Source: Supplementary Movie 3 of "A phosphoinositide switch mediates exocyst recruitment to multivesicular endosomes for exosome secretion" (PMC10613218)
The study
The authors study how multivesicular endosomes (MVEs), whose internal vesicles are released as exosomes, are sent to the plasma membrane rather than to lysosomes. They test the exocyst, an eight-protein vesicle-tethering complex, and membrane phosphoinositides, in cultured cells using knockdown, inhibitors and imaging.

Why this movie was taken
To follow the exocyst and MVEs together in live cells, after antibody staining of fixed cells. Cells (probably the human breast cancer line MDA-MB-231; not stated for this movie) express GFP-Exo70, an exocyst subunit, and mScarlet-CD63, an MVE marker. No drug or knockdown is mentioned. Green is presumably GFP-Exo70 and magenta mScarlet-CD63; overlap would look white. Single-panel, two-colour time-lapse confocal imaging of a small cropped region at 37 °C, 1 s per frame; the printed clock runs from 00:00 to 05:00 (min:s). Scale bar (white, top right) 1 µm. The frames carry no label for the cell edge.

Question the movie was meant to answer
Where are the Exo70 and CD63 signals relative to each other, and how does each behave over time?

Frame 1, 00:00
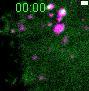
The cell is sorting late endosomal compartments between two fates. MVEs carry internal vesicles, and their outer membrane can fuse either with lysosomes, which degrade the contents, or with the plasma membrane, which releases them as exosomes. CD63, a tetraspanin, marks MVEs but also lysosomes, so it does not reveal fate by itself. In other secretory routes, the exocyst tethers vesicles to their target membrane before SNAREs drive fusion, and Exo70 helps by binding the phosphoinositide PI(4,5)P2. The movie asks whether Exo70 sits on MVEs and whether the two travel, persist or disappear together.

At the start, much of the GFP-Exo70 is spread as a weak, grainy haze, consistent with a cytosolic pool, and it drops off toward a dark side that is probably outside the cell. The brightest CD63 compartments are clustered, and they differ: two carry strong Exo70 off-centre, as if it occupied a patch or a closely attached neighbour, while the largest, over 1 µm across, shows CD63 with little Exo70 enrichment. Fainter CD63 structures are scattered through the cytoplasm, some with possible weak Exo70. Exo70 therefore seems to associate with only some CD63 compartments, but one frame cannot separate stable recruitment from chance overlap, nor show docking or fusion.

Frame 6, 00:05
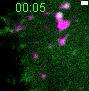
The Exo70-positive compartments keep their Exo70 while they move, which argues for physical association over chance overlap. The uppermost one travels about 2 µm in 5 s, a speed suggesting motor-driven transport on microtubules, and Exo70 and CD63 go together. Exo70 lies toward its trailing side at first, though on a moving organelle this offset could come from imaging the channels one after the other.

The second closes the gap to the large CD63 compartment, and their CD63 signals become continuous. Exo70 stays concentrated in the upper member and does not visibly spread into the large one, so they are probably in contact rather than fully merged, though they may only overlap in projection.

Below them, a CD63 structure stretches into a tubule over 1 µm long, then shortens into a brighter body with a tail, as if pulled and released. Small CD63 spots nearer the edge brighten, probably by moving into focus. Nothing here shows fusion with the plasma membrane.

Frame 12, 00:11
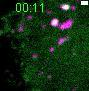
The Exo70-positive MVE pulls away from the large CD63 compartment and keeps its Exo70. A CD63 bridge still joins them at 00:07, narrows over the next second or two, and a gap is clear by 00:10. Exo70 never visibly spreads into the large compartment, so they probably touched or joined only briefly, although exchange of membrane or contents through the bridge cannot be excluded. The freed MVE is rounder, with Exo70 across most of it, while its partner is drawn out into a bar, perhaps by motors or reorientation.

The uppermost MVE has nearly stopped, and its Exo70 looks stronger relative to CD63. This could be further recruitment or a change of focus; a pause alone does not show tethering.

The lower CD63 compartment stretches again, looks briefly beaded at 00:09, then shortens, suggesting repeated tubulation without clear fission. Near the edge, one CD63 spot dims and another fades over 2–3 s, as expected for drift out of focus; exocytosis is not demonstrated.

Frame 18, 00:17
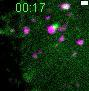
The two Exo70-positive MVEs keep their Exo70, and brief displacements between the markers look more like motion than detachment. On the uppermost MVE, Exo70 and CD63 separate at 00:16 but overlap again at 00:17. The central MVE holds almost still with its Exo70 until 00:16, then its CD63 jumps nearly 1 µm while Exo70 appears close to the former position. If the channels are recorded in turn, Exo70 first, a jumping organelle would look split this way; real shedding remains possible until the central pair is seen to rejoin. Some of the offset I first read as an Exo70 patch may have the same cause.

The large, Exo70-poor CD63 compartment elongates, shifts away and loses most of its signal over 00:13–00:15, probably by leaving the focal plane, so this is not evidence of secretion. The lower compartment stretches and shortens once more. Another Exo70-poor CD63 compartment enters from deeper in the cell, and one near the edge brightens and rounds up, so Exo70 enrichment remains selective.

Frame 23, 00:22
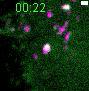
The central MVE is being carried toward the cell's edge side with its Exo70 still attached, covering nearly 3 µm in 5 s at about 0.6 µm/s, probably by motors on microtubules. Its Exo70 and CD63 rejoin at 00:18, split again at 00:19 and overlap by 00:20, with Exo70 always on the trailing side. This recoupling argues against the shedding I left open at 00:17, and fits a moving organelle imaged one channel after the other.

At 00:21 this MVE meets a small CD63 compartment, which is no longer separate at 00:22; fusion and simple overlap look the same here.

An Exo70-poor CD63 compartment runs the other way, inward from near the edge, by about 3 µm. Fast transport therefore does not require visible Exo70 enrichment. Another stretches into a bar at 00:20, then shortens, while its neighbour fades, probably out of focus. The uppermost MVE stays nearly in place, keeping its Exo70.

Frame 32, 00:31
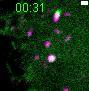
The central MVE has stopped its run, having come only within about 3.5 µm of the cell's edge, and now drifts about 1.6 µm over 9 s, mostly parallel to the edge and slightly deeper into the cytoplasm. It keeps its Exo70, so the run did not end in visible docking or secretion. From 00:25 a CD63-rich, Exo70-poor lobe emerges from it, lengthens at 00:26 and is a separate body by 00:28. This could be fission of an Exo70-poor domain, or release of a neighbour after brief contact, possibly the one that met it at 00:21. Either way, Exo70 stays with the original MVE, suggesting that it does not spread freely between touching compartments.

The uppermost MVE, nearly stationary until 00:30, jumps about 1.5 µm by 00:31. Its Exo70 lags behind its CD63, as in the earlier channel-delay splits, though rejoining has yet to be seen.

Near the edge, an Exo70-poor compartment dims at 00:28 and recovers by 00:30, supporting focus drift over exocytosis for such brief fades.

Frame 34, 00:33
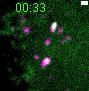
Both Exo70-positive MVEs are moving again and carry their Exo70 with them. After its jump, the uppermost MVE travels a further 1 µm or so toward the other compartments by 00:32, then slows, covering about half that distance in the next second. Its Exo70, which lagged behind at 00:31, largely overlaps CD63 again at 00:32 and 00:33. This is the rejoining I was waiting for, and it favours motion between sequentially recorded channels over shedding.

The central MVE reverses its inward drift and heads back toward the edge side at about 0.6 µm/s, similar to its earlier run. Such reversals would fit opposing microtubule motors on one organelle. Its leading side becomes CD63-rich as it speeds up, and Exo70 trails; channel delay probably explains this, but a stretched Exo70-poor domain or an attached neighbour remains possible.

The Exo70-poor compartments mostly make smaller movements and do not visibly gain Exo70, so enrichment remains selective. No docking or secretion is evident.

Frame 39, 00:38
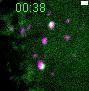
Both Exo70-positive MVEs have largely paused, and the pause helps explain the marker offsets. As the central one stops its run at 00:34–00:35, its CD63-rich leading side disappears and the two markers overlap again. This favours channel delay over the stretched domain or neighbour I left open at 00:33. CD63 lies ahead again at 00:37, and the MVE moves about 0.5 µm toward the edge side by 00:38. Here, though, the offset is partly sideways to its net travel, so an Exo70 patch or wobbling of the organelle may contribute.

The uppermost MVE shifts by only about half a micrometre, its markers overlapping closely, and becomes rounder by 00:38. Such halts could reflect balanced motors, cytoskeletal obstacles or tethering, which these frames cannot separate.

The Exo70-poor compartment between them brightens in CD63 without gaining Exo70, probably through focus. The uppermost MVE's small neighbour fades over about 2 s, while another dims and recovers, so secretion remains undemonstrated.

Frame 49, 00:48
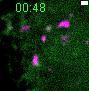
The central MVE repeatedly touches an Exo70-poor CD63 neighbour without visibly passing Exo70 to it. The two meet by 00:40, narrow to a thin bridge at 00:43, stand apart at 00:45, touch again at 00:46 and form one elongated outline by 00:48. Exo70 stays at the lower, MVE end. This fits transient contact or kiss-and-run exchange better than full merger, at least until the last contact.

Exo70 on this MVE weakens after 00:41. The uppermost MVE also fades in both markers, almost in place, dimming unevenly and partly regaining CD63 at 00:43 and 00:46. Exocytosis would more simply give one lasting loss, so a focus shift is likelier, though fusion or Exo70 release is not excluded. The compartment between them stays bright in CD63, so any focus change is not uniform.

A large Exo70-poor CD63 compartment appears deeper in the cell by 00:43, changes shape and moves about 1.5 µm toward the edge, again without visible Exo70 enrichment.

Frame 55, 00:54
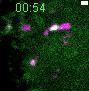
The uppermost MVE regains both Exo70 and CD63, so its earlier fading was probably a shift in focus rather than fusion or lasting Exo70 loss, weakening the alternatives I left open at 00:48. It brightens strongly from 00:52 and moves nearly 1 µm toward the large Exo70-poor compartment. By 00:54 it lies between that compartment and a smaller CD63 neighbour it had already touched from 00:49, their outlines forming a chain. Exo70 stays concentrated in the middle member, again fitting contact without visible mixing, although membrane or cargo exchange cannot be judged.

The central MVE and its CD63-rich partner sit side by side at 00:50, then become one compact, Exo70-positive body with a faint CD63 tail by 00:51. A small CD63 spot appears beside it and fades within about 2 s. The partner may have merged, left the focal plane or partly split off. The MVE looks smaller and dimmer at 00:54, but secretion is not demonstrated.

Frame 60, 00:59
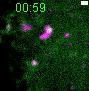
The large Exo70-poor CD63 compartment breaks contact with the uppermost Exo70-positive MVE, then slides past it toward the edge side, and Exo70 does not visibly follow. A clear gap opens at 00:55–00:56 as the compartment stretches and looks two-lobed. It then moves about 3 µm in 3 s, meeting the MVE at 00:57, lying beneath it at 00:58 and extending beyond it at 00:59, slower by then. This probably reflects motor transport, and the separation argues against full merger in the chain at 00:54.

Their CD63 is continuous again at 00:59, so fusion remains possible, but Exo70 stays concentrated in the upper member. CD63 beside that Exo70 may belong to the small neighbour, which is no longer separate, although motion between channels could add to the offset.

The central MVE stays nearly in place with its Exo70. Its CD63 weakens at 00:56 and recovers the next second, which does not look like secretion. Its faint tail disappears by 00:58, through focus or detachment.

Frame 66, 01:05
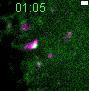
The Exo70-positive uppermost MVE and the large Exo70-poor CD63 compartment are now travelling together toward the edge side, which suggests they are tethered or partly fused rather than just passing. Their connection thins to a narrow CD63 bridge at 01:00–01:01. Instead of breaking, it shortens by 01:02, and the two become one elongated body with a thin tip reaching toward the edge at 01:03. The Exo70-bearing end covers nearly 3 µm in the last 4 s, about 0.7 µm/s, consistent with motor transport along microtubules.

Exo70 still does not spread through the joined body, staying at its trailing end. There it dims at 01:02–01:03, then becomes very bright by 01:05, through refocusing, crowding or further recruitment. A CD63-rich lobe beside it at 01:05 leaves two membranes in contact possible, so full merger is unproven.

The central MVE drifts slightly inward and loses much of its CD63 signal by 01:05, with weak Exo70 still present. Whether this lasts must be seen before considering secretion over focus drift.

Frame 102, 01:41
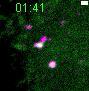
The cell brings the uppermost Exo70-positive MVE to within about 1 µm of its edge, then carries it back inward with its Exo70, so arrival near the plasma membrane does not commit it to visible secretion. Its broad CD63-rich part shrinks on the way. A small Exo70-poor body is separate at 01:06 and then fades, and the CD63 signal of the whole assembly nearly halves within the next second. At 01:11 the MVE jumps about 1 µm inward, leaving a faint CD63 spot behind. Some Exo70-poor membrane was therefore attached rather than fully mixed; focus loss or secretion of the missing part cannot be excluded. By 01:17 the MVE is about 3 µm from the edge and lingers, probably under balanced motors or tethering.

The central MVE regains CD63 with its Exo70 by 01:08, arguing against the secretion I left open at 01:05. It becomes rounder and brighter by 01:21, through refocusing, growth or recruitment. From 01:28 it runs about 2 µm inward in 4 s, with CD63 leading at 01:30, then stops abruptly.

Exo70-poor CD63 compartments adjoin the uppermost MVE from 01:31. One remains in contact at 01:41 without visibly gaining Exo70, so touching again does not equalise the markers.

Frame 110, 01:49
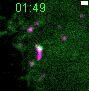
The central Exo70-positive MVE leaves its resting place and runs about 3 µm to within roughly 1 µm of the edge after 01:44, mostly at 0.4–0.7 µm/s and reaching about 1 µm/s, as expected for motor transport. CD63 leads and Exo70 trails at 01:44–01:46, again fitting channel delay. Both markers dim sharply from 01:46, yet a faint body, the same MVE by its continuous path, still carries them at 01:49. Because it keeps moving while dim, a focus shift is likelier than complete exocytosis; partial release or Exo70 loss remains possible.

The uppermost MVE stays nearly in place while its small Exo70-poor partner closes in, and by 01:46 they form one compact body. By 01:48 a CD63-rich, Exo70-poor lobe extends from the opposite side, lengthening to about 1 µm by 01:49. The partner may have slid past, or the two may have fused and a tubule been drawn out. Exo70 stays at the original end, so even this close contact does not visibly spread it.

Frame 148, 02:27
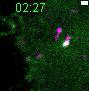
The cell parks the central Exo70-positive MVE beside its edge without visibly secreting it. After reaching the edge the MVE settles by 01:55, and a dim spot carrying both markers then stays within about 0.3 µm of one place, some 0.7 µm from the edge, until 02:27. Nothing was visible there before the MVE arrived. In mammary epithelial cells, exocyst and recycling vesicles arrive only 10–14 s before fusion (PMC6277416), so this longer stay looks more like a pause, loose tethering or a position below focus than prompt exocytosis.

The CD63-rich lobe detaches from the upper MVE: at 01:51 it is a separate body about 1.6 µm away, fading by 01:53, while the MVE advances into its former place with all the strong Exo70. That supports a departing partner over channel delay.

The upper MVE dims between 01:57 and 02:06 as it turns inward, then regains both markers, so it had not secreted. It covers about 3.5 µm inward by 02:21, then nearly stops. By 02:13 it adjoins a small Exo70-poor compartment, while another comes up from the edge side, almost touches and fades. Exo70 stays on the MVE. At 02:27 another Exo70-poor compartment is drawn into a tail, as if pulled.

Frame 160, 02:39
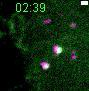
The cell brings the parked Exo70-positive MVE back from its edge. The dim spot that had stayed beside the edge brightens in both markers from 02:32 and runs inward, covering about 2.7 µm by 02:37, while its old site empties. This continuous path makes it very probably the central MVE that faded there at 01:46–01:49, so its long dimming was not complete secretion; refocusing explains most of the recovery, though renewed recruitment could add to it. On the way it meets an Exo70-poor CD63 spot at 02:34, and by 02:35 only one body remains. The two may have merged, or the spot may have left focus.

The upper MVE keeps its Exo70 while changing partners. Its small CD63 neighbour fades by 02:33, and the tailed Exo70-poor compartment rounds up, travels about 2.5 µm and touches it by 02:36. By 02:39 they adjoin closely, with Exo70 still concentrated on the MVE's side. Slight Exo70 sharing cannot be excluded, but full mixing is not evident. The MVE has shifted about 1.3 µm back toward the edge side, without visible secretion.

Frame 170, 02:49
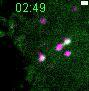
The upper Exo70-positive MVE swings around its Exo70-poor CD63 partner, then pulls away with its Exo70. It moves beneath the partner by 02:42–02:44, then round to the inward side by 02:46. By 02:49 it is a distinct body carrying both markers, with only a thin, Exo70-containing link to the partner. The partner barely moves until about 02:46, so channel delay alone cannot explain the offset; two attached organelles, or domains of one organelle dividing, fit better. The Exo70 end covers nearly 3 µm in the last 5 s, probably pulled by motors, while the partner still shows no visible Exo70 enrichment. This weakens the Exo70 sharing I left open at 02:39, although cargo exchange could go unseen.

The MVE near the edge keeps its Exo70. Its CD63 dims and smears at 02:46 but recovers within a second, which fits motion or focus rather than secretion. The small neighbouring compartment brightens in CD63 without visibly acquiring Exo70.

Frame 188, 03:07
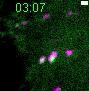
The upper Exo70-positive MVE does not complete the separation that looked possible at 02:49. At 02:52 a CD63-containing neck still joins it to its Exo70-poor partner, and by 02:55 the two adjoin again, so a persistent tether or unfinished membrane division fits better than release. The Exo70-bearing end stays on the inward side until 03:01, swings beneath the partner by 03:04, and ends on its edge-facing underside at 03:07. The pair moves toward the edge side and nears the other Exo70-positive MVE, with a small gap remaining. Motors pulling on linked organelles could produce this swinging.

Exo70 still does not visibly spread into the partner. Exo70 protrudes beyond CD63 at 03:01 and 03:07, through a patch or channel delay. The partner's CD63 extension at 03:04 could be stretching or the small spot seen beside the pair at 02:58.

The edge-side MVE barely moves and keeps both markers, compatible with tethering but not proof of it. The inward Exo70-poor neighbour dims and recovers by 03:01, probably through focus. No secretion is evident.

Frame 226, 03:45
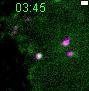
The Exo70-poor compartment finally parts from its Exo70-positive companion and takes little Exo70 with it. The Exo70-bearing end dims from 03:11, briefly adjoins the edge-side MVE at 03:15–03:17, then regains both markers by 03:21, which favours refocusing over lasting loss. At 03:33 a clear gap opens, and the partner moves about 2 µm inward by 03:45. Its Exo70 stays near a quarter of its CD63 signal, against about three quarters on the MVEs. This supports two attached organelles, or division into Exo70-rich and Exo70-poor parts; the tether I favoured at 03:07 was not permanent.

The freed Exo70-rich body fades almost at once, CD63 more than Exo70, so that by 03:34–03:35 it shows Exo70 with hardly any CD63. It travels about 2 µm and reaches the edge-side MVE at 03:37. A dim Exo70-rich spot remains beside that MVE, and from 03:42 one moves on toward the edge. Pass-by without full merger therefore fits, although some transfer is possible. Focus loss, CD63 release and membrane division could all explain the lost CD63.

The edge-side MVE brightens in both markers as this body passes and moves about 1.2 µm along the edge by 03:45, so it has not secreted.

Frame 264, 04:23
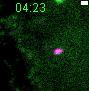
The cell loses sight of its last bright Exo70-positive MVE within about 2 s. Both markers are bright at 03:47 and fall to less than half by 03:49, together, while the dim body moves nearly 1 µm to within about 0.8 µm of the edge; it vanishes at 03:52. This could be secretion: in mammary cells Exo70 leaves about 1.3 s after fusion (PMC6277416). Yet the central MVE dimmed just as fast at 01:46–01:47 and returned, and a weak spot with both markers reappears at this place from 03:58 to about 04:22, so focus drift is at least as likely. mScarlet-CD63 is not a designed pH reporter, so absence of a flash says little.

The Exo70-rich spot with little CD63 that left the MVE's side reaches the edge by 03:48, before the MVE has vanished. It is brightest at 03:56 and fades by 04:11. It may be exocyst at the plasma membrane, but it did not arise from the MVE's disappearance.

One Exo70-poor compartment moves about 3 µm toward the edge by 04:17, then reverses inward by over 1 µm, without strong Exo70 enrichment. Its smaller neighbour shrinks and is gone by 03:58, through focus loss or merger.

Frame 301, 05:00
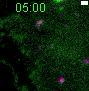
The cell moves the Exo70-poor CD63 compartment about 4 µm roughly parallel to the edge, without delivering it there. It covers most of this between 04:29 and 04:42 at about 0.3 µm/s, dimming around 04:37 and recovering, then shifts sideways by 04:48 and nearly halts. This fits slow or interrupted motor transport passing briefly out of focus. Pale parts leave slight Exo70 possible, but no strong enrichment develops.

A faint CD63 structure emerges nearer the edge at 04:29, looks two-part at 04:35–04:42, and is compact by 04:48. It is brightest in CD63 around 04:52–04:57, then pales again, and carries some Exo70, between the rich and poor classes. It appears more than 4 µm from where the lost Exo70-positive MVE faded, so a newcomer is likelier, and the secretion candidate stays unresolved. Another CD63 compartment appears deeper in the cell by 04:49.

Exo70 also gathers without comparable CD63, in small edge patches that may be exocyst at the plasma membrane and in a larger structure at the border of the view that is strongest near 04:30. Over the five minutes, Exo70 travelled with selected MVEs and did not visibly spread into partners; secretion was never directly shown.

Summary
The cell moves late endosomal compartments that may be degraded or secreted, and Exo70, a subunit of the tethering complex exocyst, marks only some of them. At 00:00 two CD63 compartments, probably MVEs, carry strong Exo70, while the largest carries almost none. Both Exo70-positive MVEs keep their Exo70 through pauses, reversals and runs at about 0.6–1 µm/s, probably driven by microtubule motors. Both repeatedly meet Exo70-poor CD63 compartments, sometimes forming continuous outlines (00:07, 00:48, 00:59), without visibly passing Exo70 on. The upper MVE comes within about 1 µm of the edge at 01:10 and goes back inward. The central one dims beside the edge by 01:49, stays there as a weak spot with both markers for about 40 s, then returns brightly from 02:32. The upper MVE swings around an Exo70-poor partner from 02:39 and parts from it at 03:33. The last bright Exo70-positive MVE fades between 03:47 and 03:49 near the edge, by focus loss or secretion. Mainly Exo70-poor compartments remain at 05:00.

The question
The movie answers this partly. Exo70 is enriched on a subset of CD63 compartments and travels with them, clearly at 00:22, 01:17 and 02:08. On the marked MVEs its signal above the haze is roughly 0.6–0.8 of the CD63 signal; on the clearly Exo70-poor compartments measured it is 0–0.3. It often lies off-centre. During fast movement channel delay explains much of this: CD63 lies ahead in about three quarters of fast steps, and the markers rejoin afterwards (00:33). Beside a nearly still partner around 02:39–02:46, attached organelles or separate domains fit better. Exo70-poor compartments also move fast, pause and approach the edge, so enrichment is not needed for transport. Exo70 also forms a diffuse pool and patches with little CD63. One focal plane and an unlabelled edge leave docking, fusion and MVE fate unresolved, including the joint loss at 03:47–03:49.

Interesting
First, Exo70 stays confined during contacts, even across CD63-containing necks (00:07, 02:52). The long-lived partner of 02:36–03:33 shows at most a slight gain. Partners may touch without merging, or differ in lipids or Exo70-binding proteins. I am fairly sure of the confinement and unsure of its cause. Super-resolution or correlative electron microscopy, photobleaching and phosphoinositide sensors could test it.

Second, Exo70 is already on MVEs deep in the cytoplasm, stays during inward travel, and survives a stay of about 40 s beside the edge. It may therefore be loaded before arrival, and its presence near the edge does not ensure secretion. In mammary cells exocyst arrives with recycling vesicles only 10–14 s before fusion (PMC6277416), so MVEs may be held differently, or lie out of reach of the membrane. I am confident about the return, and its meaning is a guess. Tracking other exocyst subunits, with microtubule or motor inhibition, would help.

Third, Exo70 and CD63 can part near the edge. After 03:33 a freed Exo70-rich body loses nearly all visible CD63, and an Exo70 spot moves on to the edge by 03:48, before the neighbouring MVE has vanished. In the paper's near-membrane recording, Movie 4, the order differs: Exo70 leaves while strong CD63 remains. CD63 release, membrane division or focus drift could explain the loss here, with low confidence. Fast volumetric or TIRF imaging with pHluorin-CD63, whose signal jumps on fusion (PMC5839777), and a membrane marker could decide.

